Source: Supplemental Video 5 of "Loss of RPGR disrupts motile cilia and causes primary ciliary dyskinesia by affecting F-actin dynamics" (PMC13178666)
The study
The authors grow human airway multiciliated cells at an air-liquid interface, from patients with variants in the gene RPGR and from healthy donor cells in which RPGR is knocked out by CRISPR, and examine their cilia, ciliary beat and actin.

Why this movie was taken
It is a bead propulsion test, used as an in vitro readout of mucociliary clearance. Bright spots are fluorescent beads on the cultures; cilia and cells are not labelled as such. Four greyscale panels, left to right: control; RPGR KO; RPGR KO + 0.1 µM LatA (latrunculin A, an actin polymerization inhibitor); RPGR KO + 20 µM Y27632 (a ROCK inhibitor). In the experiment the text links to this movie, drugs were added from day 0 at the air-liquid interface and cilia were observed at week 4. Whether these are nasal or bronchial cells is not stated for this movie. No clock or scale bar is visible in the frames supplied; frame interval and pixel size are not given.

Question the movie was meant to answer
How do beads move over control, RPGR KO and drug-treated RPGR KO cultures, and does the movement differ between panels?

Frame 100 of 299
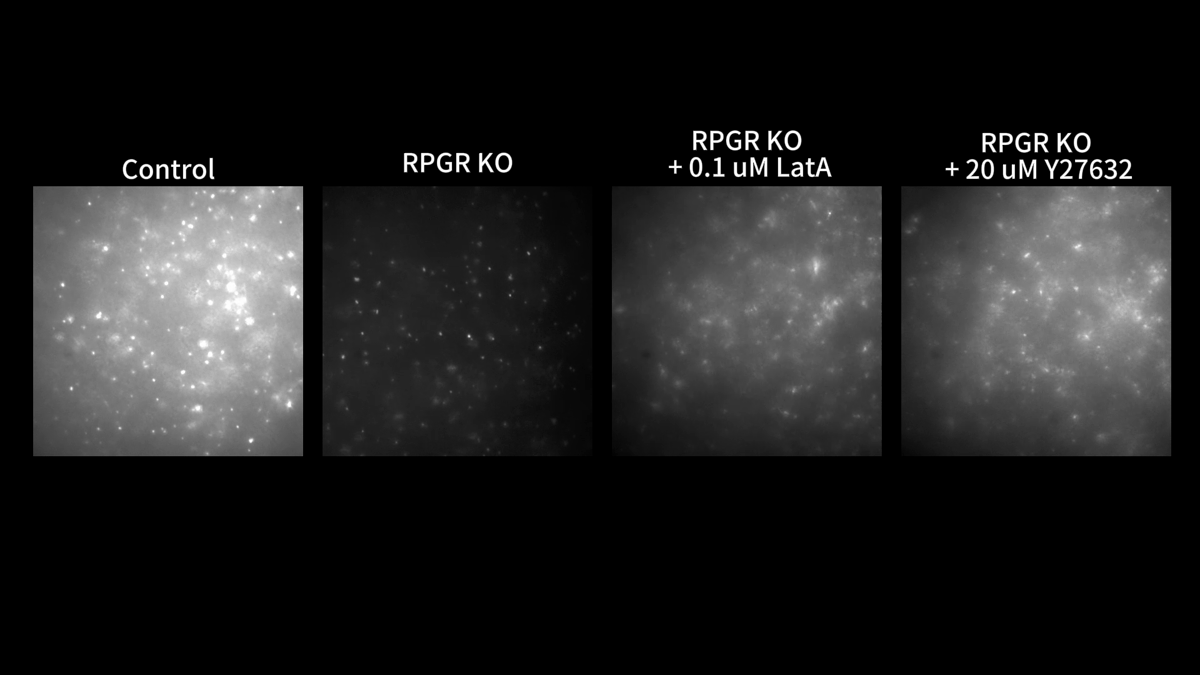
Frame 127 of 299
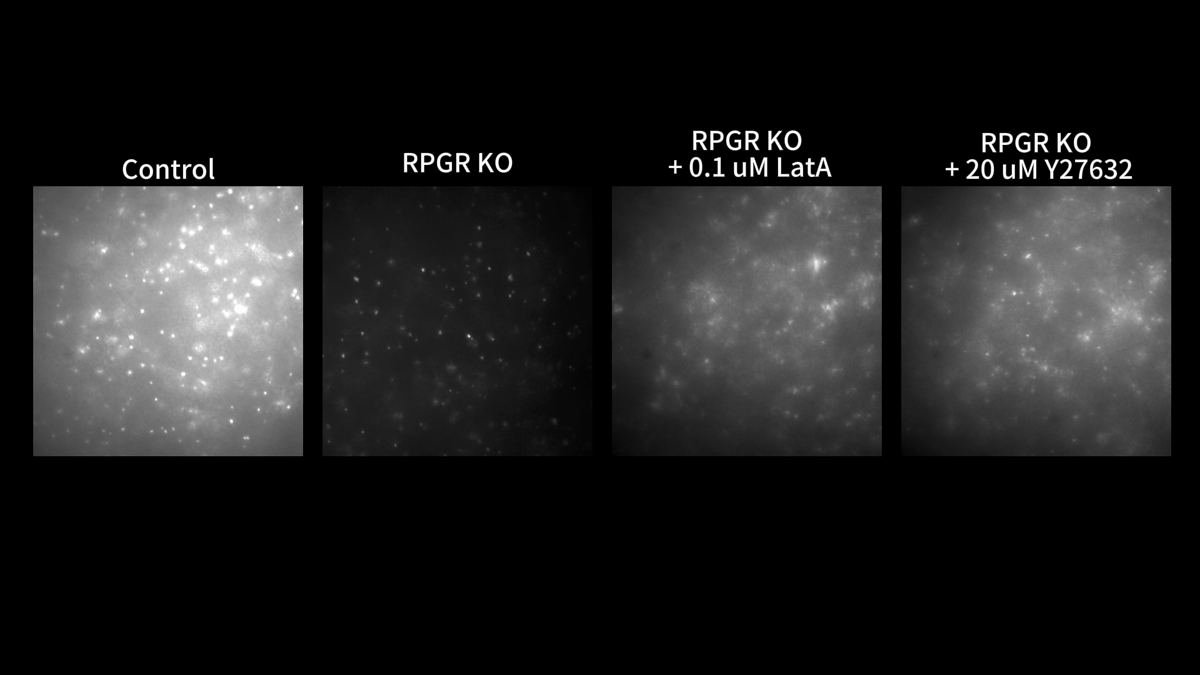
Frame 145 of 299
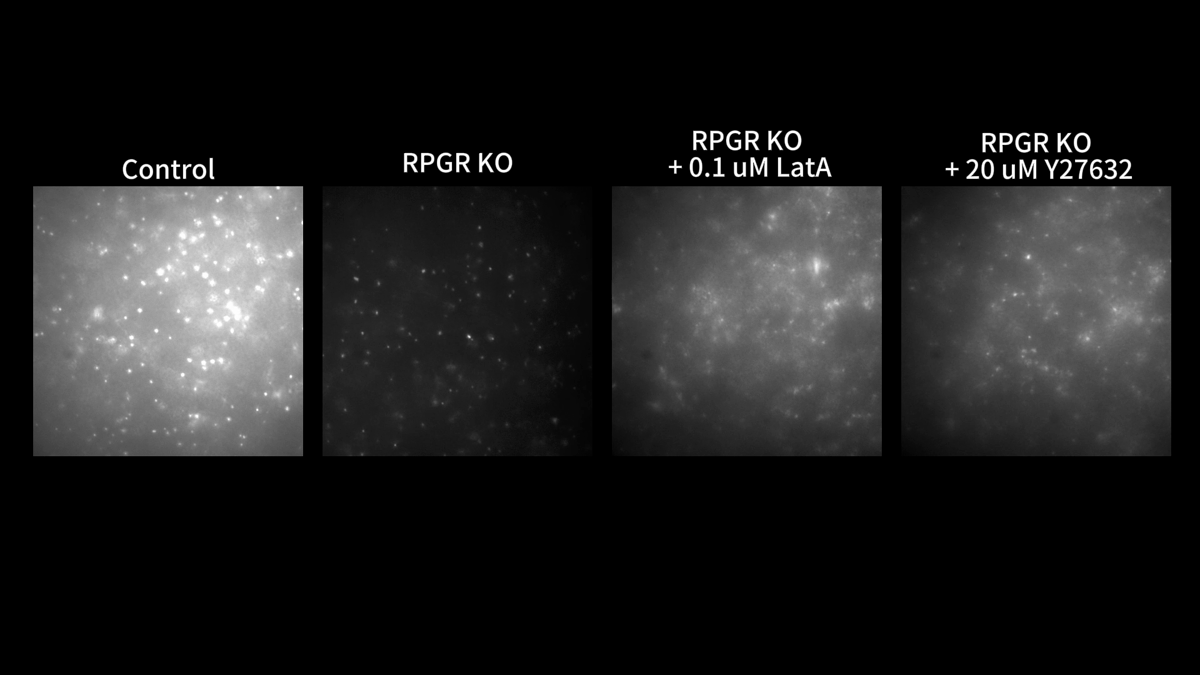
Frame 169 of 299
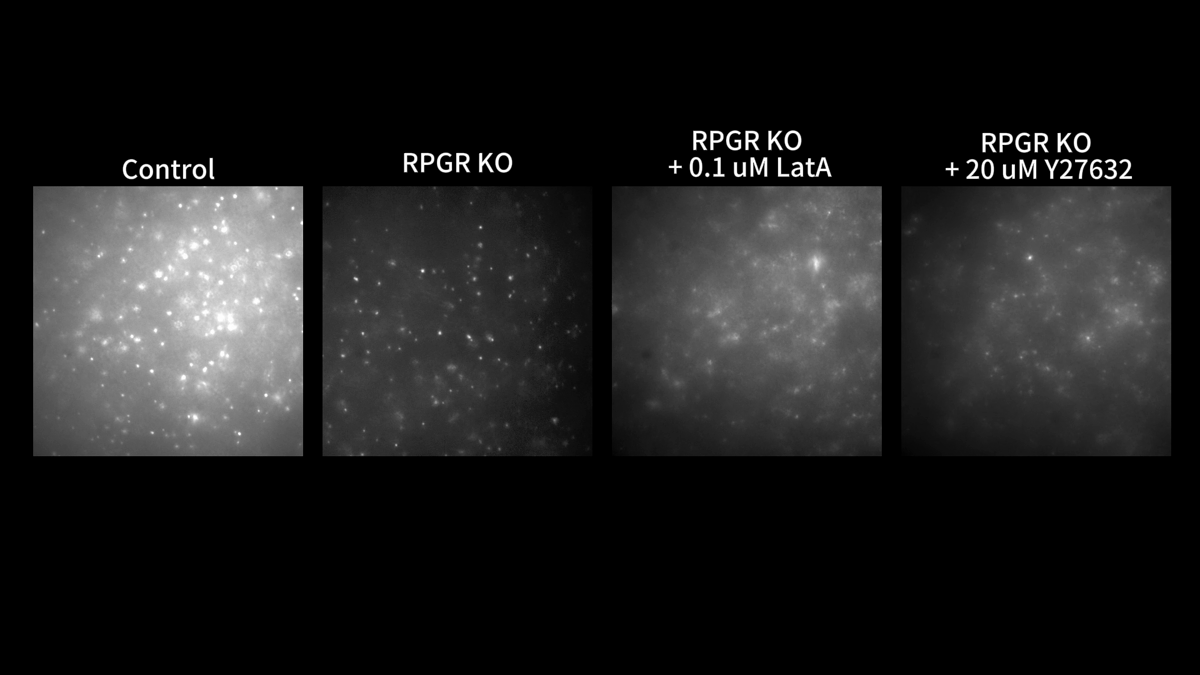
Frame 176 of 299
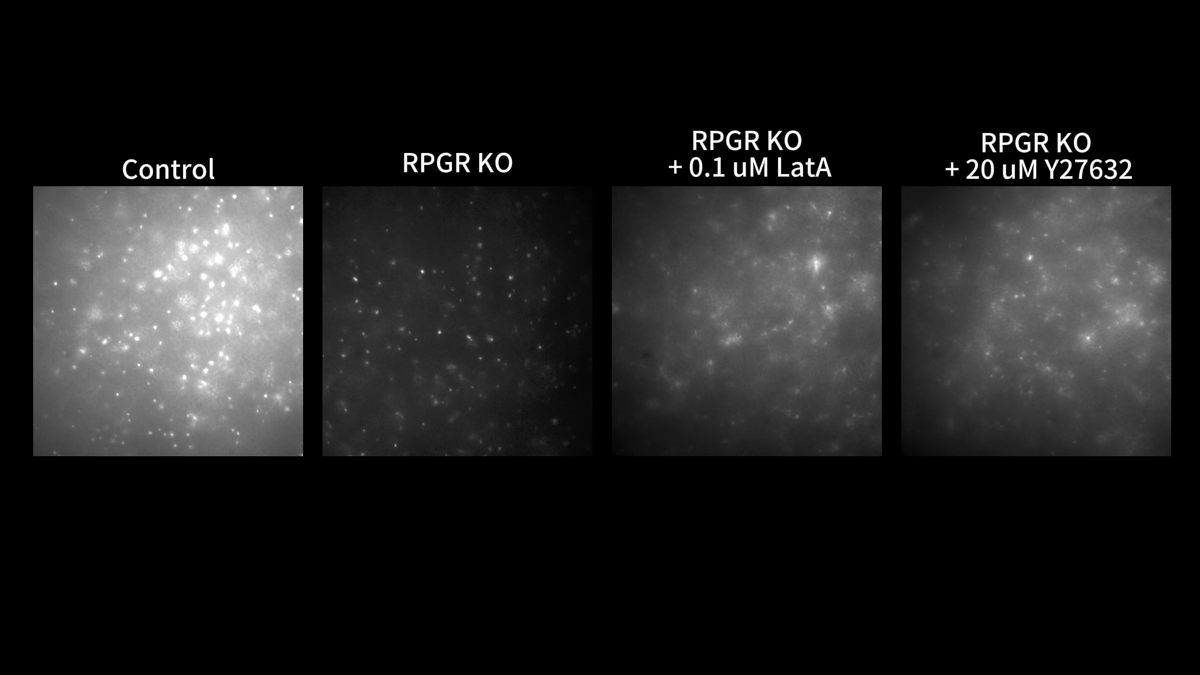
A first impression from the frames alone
The control stream may be part of a swirl, with beads turning back on the far side of the slow patch. The notes describe a stream that curves round a slower patch. On the contact sheets, beads in the dense region descend. One single bead that can be plausibly matched from about frame 77 to 197 first moves down and sideways, then sideways, then slightly back up. Beads on the opposite flank creep upward. Together this looks like rotation round the slow patch, so that patch could be the low-speed centre of a vortex and not an area of failed cilia. Swirling flow is known in cultured airway epithelium. The partial reversal in this field is my reading from sparse frames. It matters because a swirl makes net displacement a poor clearance measure: slow beads near the centre would count as poorly transported although cilia there may beat normally.

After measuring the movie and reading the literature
Beads swirl over healthy cultured airway cells
Over one healthy airway culture, beads on one side of a stream curl round a slow spot and some creep back, forming a small lopsided eddy of a kind already described in such cultures, though no single bead was seen to go all the way round.

Two limits first. No bead was seen to complete a circle (0 of 17), and cilia were not imaged under these beads, so the cause cannot be tested here.

Airway cilia must beat in a common direction to carry fluid away; where neighbouring cells point differently, fluid can turn in circles. The first reader suspected this in the control panel from sparse stills. Tracking shows the motion is real.

After removing repeated frames, I followed 319 control beads. A stream descends through the right half and bends left below a slow spot. The reader's bead is one unbroken track over frames 67-268: down and sideways, sideways, then up. Round a centre in the fast lane, 16 of 17 tracks turn clockwise, 5 by more than 180 degrees. To the left, 13 of 24 move up, against 1 of 58 in the stream. Sixteen adjacent centres show one sense of rotation in all eight sectors; none of 200 shuffles reached that number.

Other measurements narrow the claim. Seven of those 24 left-hand beads still go down, and higher on the left 10 of 12 go down and none up. Round the slow spot itself only 9 of 14 tracks turn clockwise. Left sectors are as slow as 0.01-0.11 px per frame, and the fitted core is poorly placed. So it is a small lopsided eddy, not a large symmetric vortex. A weakly ciliated patch, or return flow in the thin layer between filter and coverslip, could contribute or cause it. Whether cilia beat normally below the core is untested.

The control in Supplemental Video 3 turns the opposite way: 34 of 37 beads go left above its slow zone, 46 of 46 right below, 18 of 18 down on the left. On the right only 11 of 20 go up, so that loop is open too. KO panels have no ring, but barely move.

The paper does not discuss swirls in passages I read, but Supplemental Figure 16 displays this curl, and the 8-week control of Supplemental Figure 12J is also arched, against my idea that swirls mark young cultures. Bead results are shown as projections or plus-sign scores, so the reader's warning about net displacement corrects no number I found.

The phenomenon is established: 1-um beads circle on washed human bronchial cultures from 10 um radius up, above circularly ordered beats (PMC5799192). By the figure's bar this core is about 10-15 um wide (inference). This adds one more example.

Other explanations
1. Return flow forced by confinement: the insert is laid sample-side against the coverslip. For: strongly one-sided speed and a weak opposite turn on the stream's other flank near (220,30). Against: nothing measured; chamber height unknown. About 20% as main cause, 40% as contributor.
2. Stream bending round an unciliated or inactive patch with little true rotation. For: no closed loop, stalls at (124,125), slow left sectors, upper left moving down 10 of 12. Against: 13 of 24 left-strip tracks move up and 5 of 17 sweep over 180 degrees. About 15%.
3. Out-of-plane motion of beads. For: convergence along the lower-left edge. Against: cannot make opposed headings. About 4%.
4. Drift, swaps between beads or repeated frames. Against: still KO beads, de-duplication, five detector settings, isolated track 684, 0 of 200 shuffles. About 1%.

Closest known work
PMC5799192 (opened): washed human bronchial cultures, 1-um beads, circular motion with radii from 10 um to the whole chamber, both senses, over circularly ordered beats. Same: tracer, tissue type, scale, both senses. Differs: here one-sided, no closed loops, confined chamber, beats unmapped. What is left as new: essentially nothing beyond another example.
PMC7242329 (opened): swirls at intermediate ciliary density, aligned flow at higher density and viscosity.
PMC7616087 (opened): frog skin vortices in a plane perpendicular to the skin; different geometry.
PMC4975472 (search listing only): modelled swirling mucus.

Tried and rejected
Symmetric vortex: not supported, right flank much faster, loosely fitted core. Closed orbits: 0 of 17. Large swirl filling the left half: rejected, upper left moves down in 10 of 12. Drift, repeats and chance: rejected. Swirl in KO or drug panels: none, weak test. Swirls only at week 4: weakened by Supplemental Figure 12J. s115 as a repeat: treated as a copy.

